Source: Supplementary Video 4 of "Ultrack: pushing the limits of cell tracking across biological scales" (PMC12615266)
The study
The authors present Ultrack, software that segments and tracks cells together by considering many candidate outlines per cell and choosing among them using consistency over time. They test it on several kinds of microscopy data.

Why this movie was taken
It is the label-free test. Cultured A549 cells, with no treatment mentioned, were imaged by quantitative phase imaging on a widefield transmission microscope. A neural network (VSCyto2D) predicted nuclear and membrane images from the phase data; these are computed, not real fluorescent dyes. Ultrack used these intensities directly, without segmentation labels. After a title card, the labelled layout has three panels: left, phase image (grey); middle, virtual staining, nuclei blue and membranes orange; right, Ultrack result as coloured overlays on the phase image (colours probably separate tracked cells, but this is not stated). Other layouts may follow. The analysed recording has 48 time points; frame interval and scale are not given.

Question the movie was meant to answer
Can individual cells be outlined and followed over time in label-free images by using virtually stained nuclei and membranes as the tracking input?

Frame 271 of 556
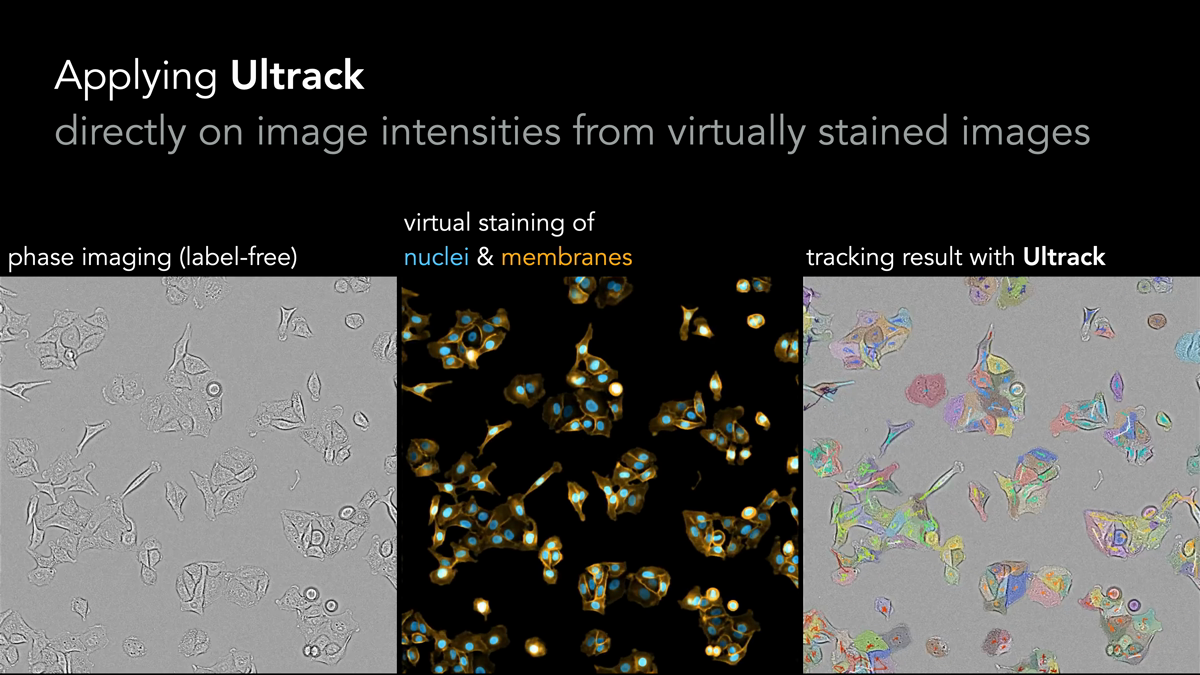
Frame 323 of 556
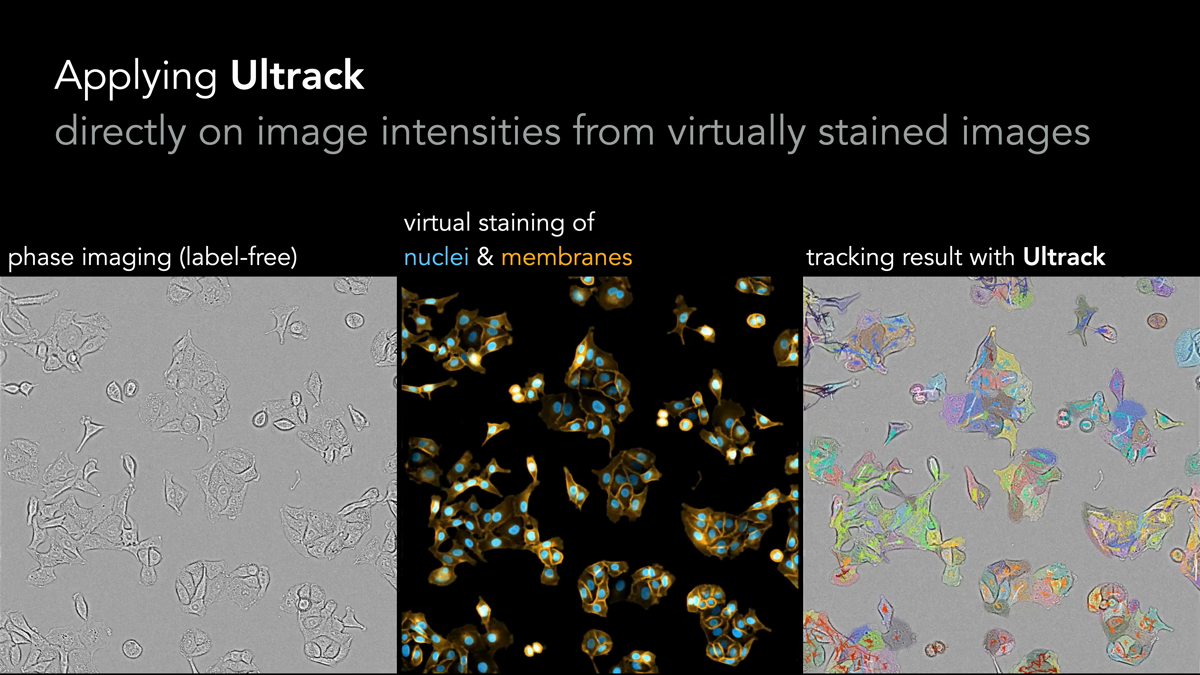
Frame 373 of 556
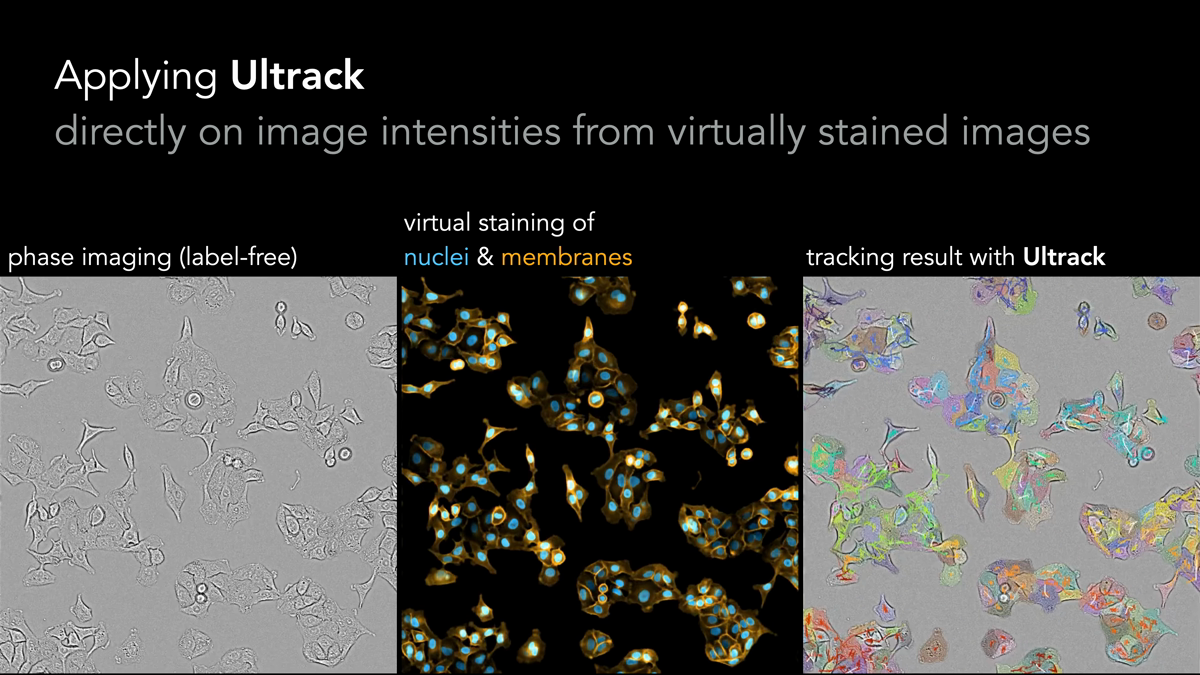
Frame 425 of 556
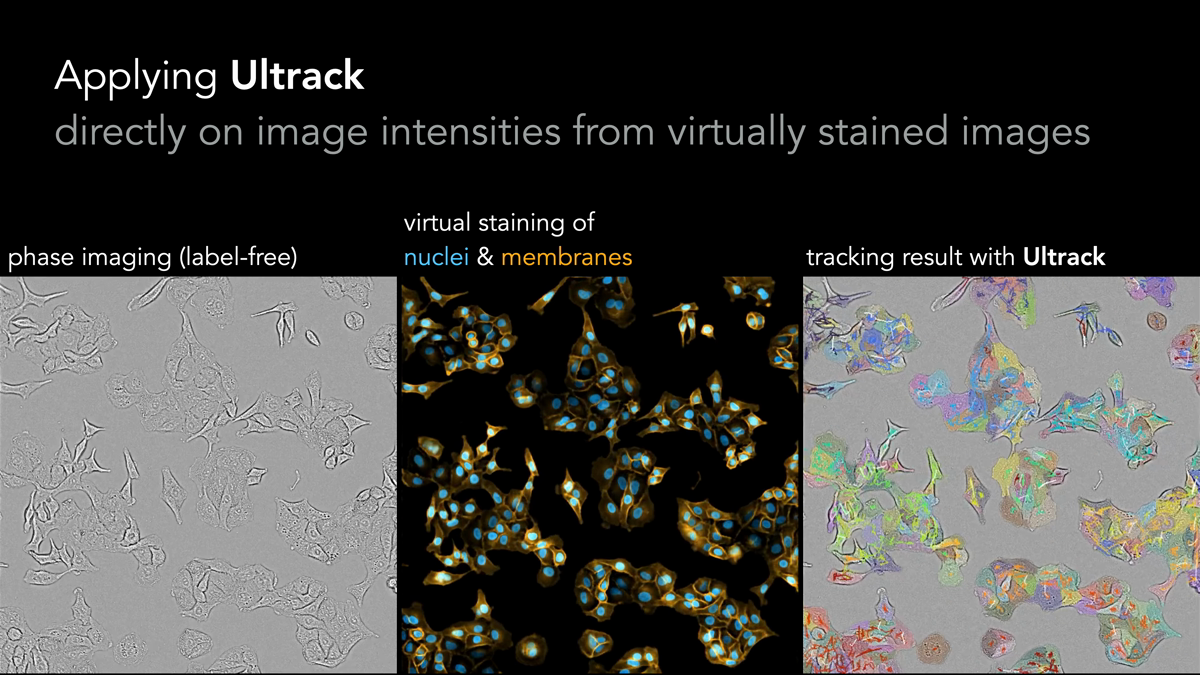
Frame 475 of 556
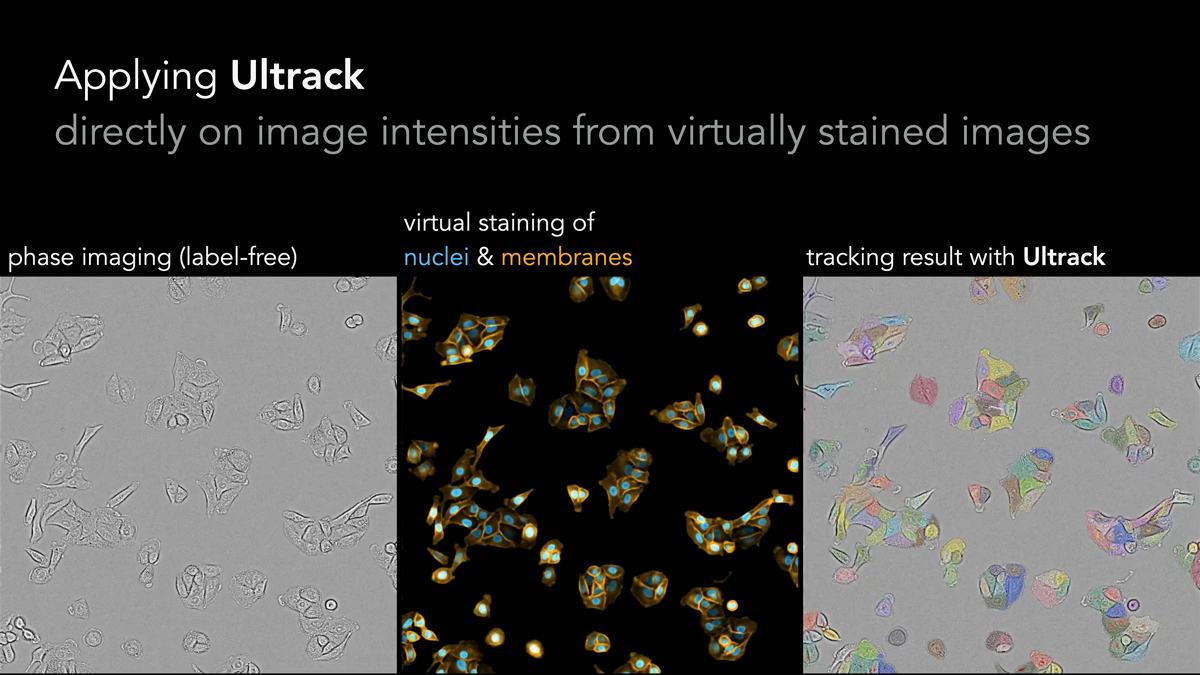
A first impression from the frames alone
The leading position survives mitosis: a leader divides and a daughter re-extends the point along the same axis. Seen: the leading cell draws out into a narrow point, rounds into a sphere near frame 289 with a thin pointed process still above it, and becomes a pair. One daughter re-extends a point in the same direction by about 311-344, and this reaches the island above near frame 400. Established: rounded mitotic cells can keep retraction fibres and residual adhesions that guide respreading. Inference: the front is a property of place (fibres, adhesive track, island geometry) that is handed to a daughter, not lost when the leader loses its polarity. It is unclear whether the thin process belongs to the dividing cell or a neighbour, and this is a single case.

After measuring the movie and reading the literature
Daughter regains a dividing leader's place, neighbour bridging
In one event in cultured lung cancer cells, the cell at the pointed tip of a small colony rounds up and divides, a neighbour keeps a point near the front meanwhile, and within two to three time points one daughter is back at the old tip facing the same way.

Two limits come first. Only one colony-tip leader was followed through division (1 of 1), and the tests of cause, cutting the neighbour's process or the fibres during mitosis, cannot be run on a movie.

What is seen: a single A549 cell draws the tip of one colony upward over 14 of 48 time points. It rounds at t18 (frame 288) and divides, one nucleus above the other. The upper daughter brings the tip to (589,324) by t21, where its mother's was at t16. This is earlier than the first reader stated. The recovery is not smooth: the tip slips back at t23, and between t23 and t25 it may be shared with a neighbour. Contact with the island above is first seen at frame 391. Raw phase shows the same shapes, with drift of at most 0.6 px.

One detail changes the reading. The thin process beside the rounded leader is a neighbour's. It grew alongside the leader before rounding, is level with or alone at the front at t17-19, and the daughter then rises along it. That neighbour is apparently a daughter of the cell behind, though no round stage was caught. Ultrack's own track runs from the leader's tip into this neighbour.

The return itself looks ordinary. Across 21 measurable divisions in the movie, 16 lay within 30 degrees of the mother's nuclear axis and 5 did not; the mean was 25 degrees against 45 when shuffled. Of 14 process sites vacated at rounding in eight cells, 11 were filled again three time points later, against 3 of 26 empty sites at right angles. Three stayed or fell empty, and E14 did not rebuild one arm. Sites were hand-marked, and the filling cell was not identified. Long-axis division and footprint re-use thus explain this event without inherited leadership; fibres and adhesive track remain inference.

The source paper treats the recording only as a tracking test, in its text, Extended Data Fig. 1 and Table 3, Fig. 1 and both supplements. The nearest known result is the neural crest leader whose distal daughter stays in front (PMC9214262); footprint memory is also known (PMC7614879). What is left as new is the bridging neighbour, once, with no evidence that it is needed. I score it a new case of a known kind.

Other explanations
1. The neighbour holds the place and the daughter climbs along it: about 40% as a contributing cause, not exclusive; 1 of 1 event. For: process present before rounding (t16-17), near the front at t17-19, daughter rises alongside. Against: E22, without such a neighbour, refilled both long processes, so a neighbour is not required. Untested by cutting.
2. Inherited leader identity, as in neural crest: about 10%. For: the tip-side daughter leads. Against: position and axis suffice; no marker; size asymmetry not measured.
3. External cue from the island above or open space: about 25% as a contributor. For: growth toward it, contact at frame 391. Against: does not explain why this daughter.
4. The new point belongs only to the neighbour: about 5%. Against: at t26 the bright daughter nucleus is at (586,341), the dim neighbour at (587,354). Identity at t23-25 is the weak stretch.
5. Staining or display artefact: under 2%.
6. Front as a property of place alone: cannot be separated from the best explanation; E14's upper daughter did not rebuild the mother's right arm, so it is not universal.

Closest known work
PMC9214262 (opened), nearest: zebrafish trunk neural crest leaders divide into a distal daughter that stays in front as leader and a proximal follower. Same: the front daughter keeps the lead. Differs: embryo, unequal daughters, fate; here one A549 leader in a dish, full rounding, a neighbour's point near the front. Left as new: only that bridging, 1 event.

PMC7614879 (opened): retraction fibres guide respreading into the mother's footprint; Ras(V12) weakens this in MCF10A. Same: footprint re-use. Differs: no leader, no neighbour.

PMC7619237 (opened): elongated tip cells and crest leaders divide without rounding into leader and follower; endothelial cells in 2D round. Differs: this leader rounds fully and a daughter still leads.

PMC4610218 (opened): zebrafish tip cells (n=15) round while front filopodial dynamics are not markedly changed. Differs: here the visible process is the neighbour's.

Abstract or opening only: PMC4910015, edge retraction and spindle axis; PMC4872764, long axis predicts division axis in 3D; PMC4654812, tip-cell overtaking.

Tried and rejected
- Round-cell detector found 4 objects and missed the visible event; not used.
- Looser detector: 432 mostly non-mitotic blobs. Phase ring score: 438 hits, many false, but it found the positive case; used to pick candidates only, so there is no mitosis count.
- First axis test on six hand-picked cells: 3, 16, 22, 13, 0, 4 deg, mean 9.6 v 49 mispaired. Selection bias; its (22/90)^6 value is not relied on and it is replaced by the 21-event test, which is weaker (mean 25).
- All 24 events unfiltered: 18 of 24 within 30 deg, mean 24.4. Three dropped on inspection (E16, E21, E23; two of these were 23 and 0 deg, favourable). Other pairings were not all re-checked; nuclei are often nearly round, so axes are noisy.
- Elongated-nucleus subset (aspect over 1.3): 11 of 12 within 30 deg, mean 18.7; it includes no dropped event.
- Thin process as the leader's own fibre: rejected.
- Ultrack colours as lineage: rejected.
- Videos 1 and 3 as controls: not usable.
- Search for wound-edge leaders replaced at division: no direct match.

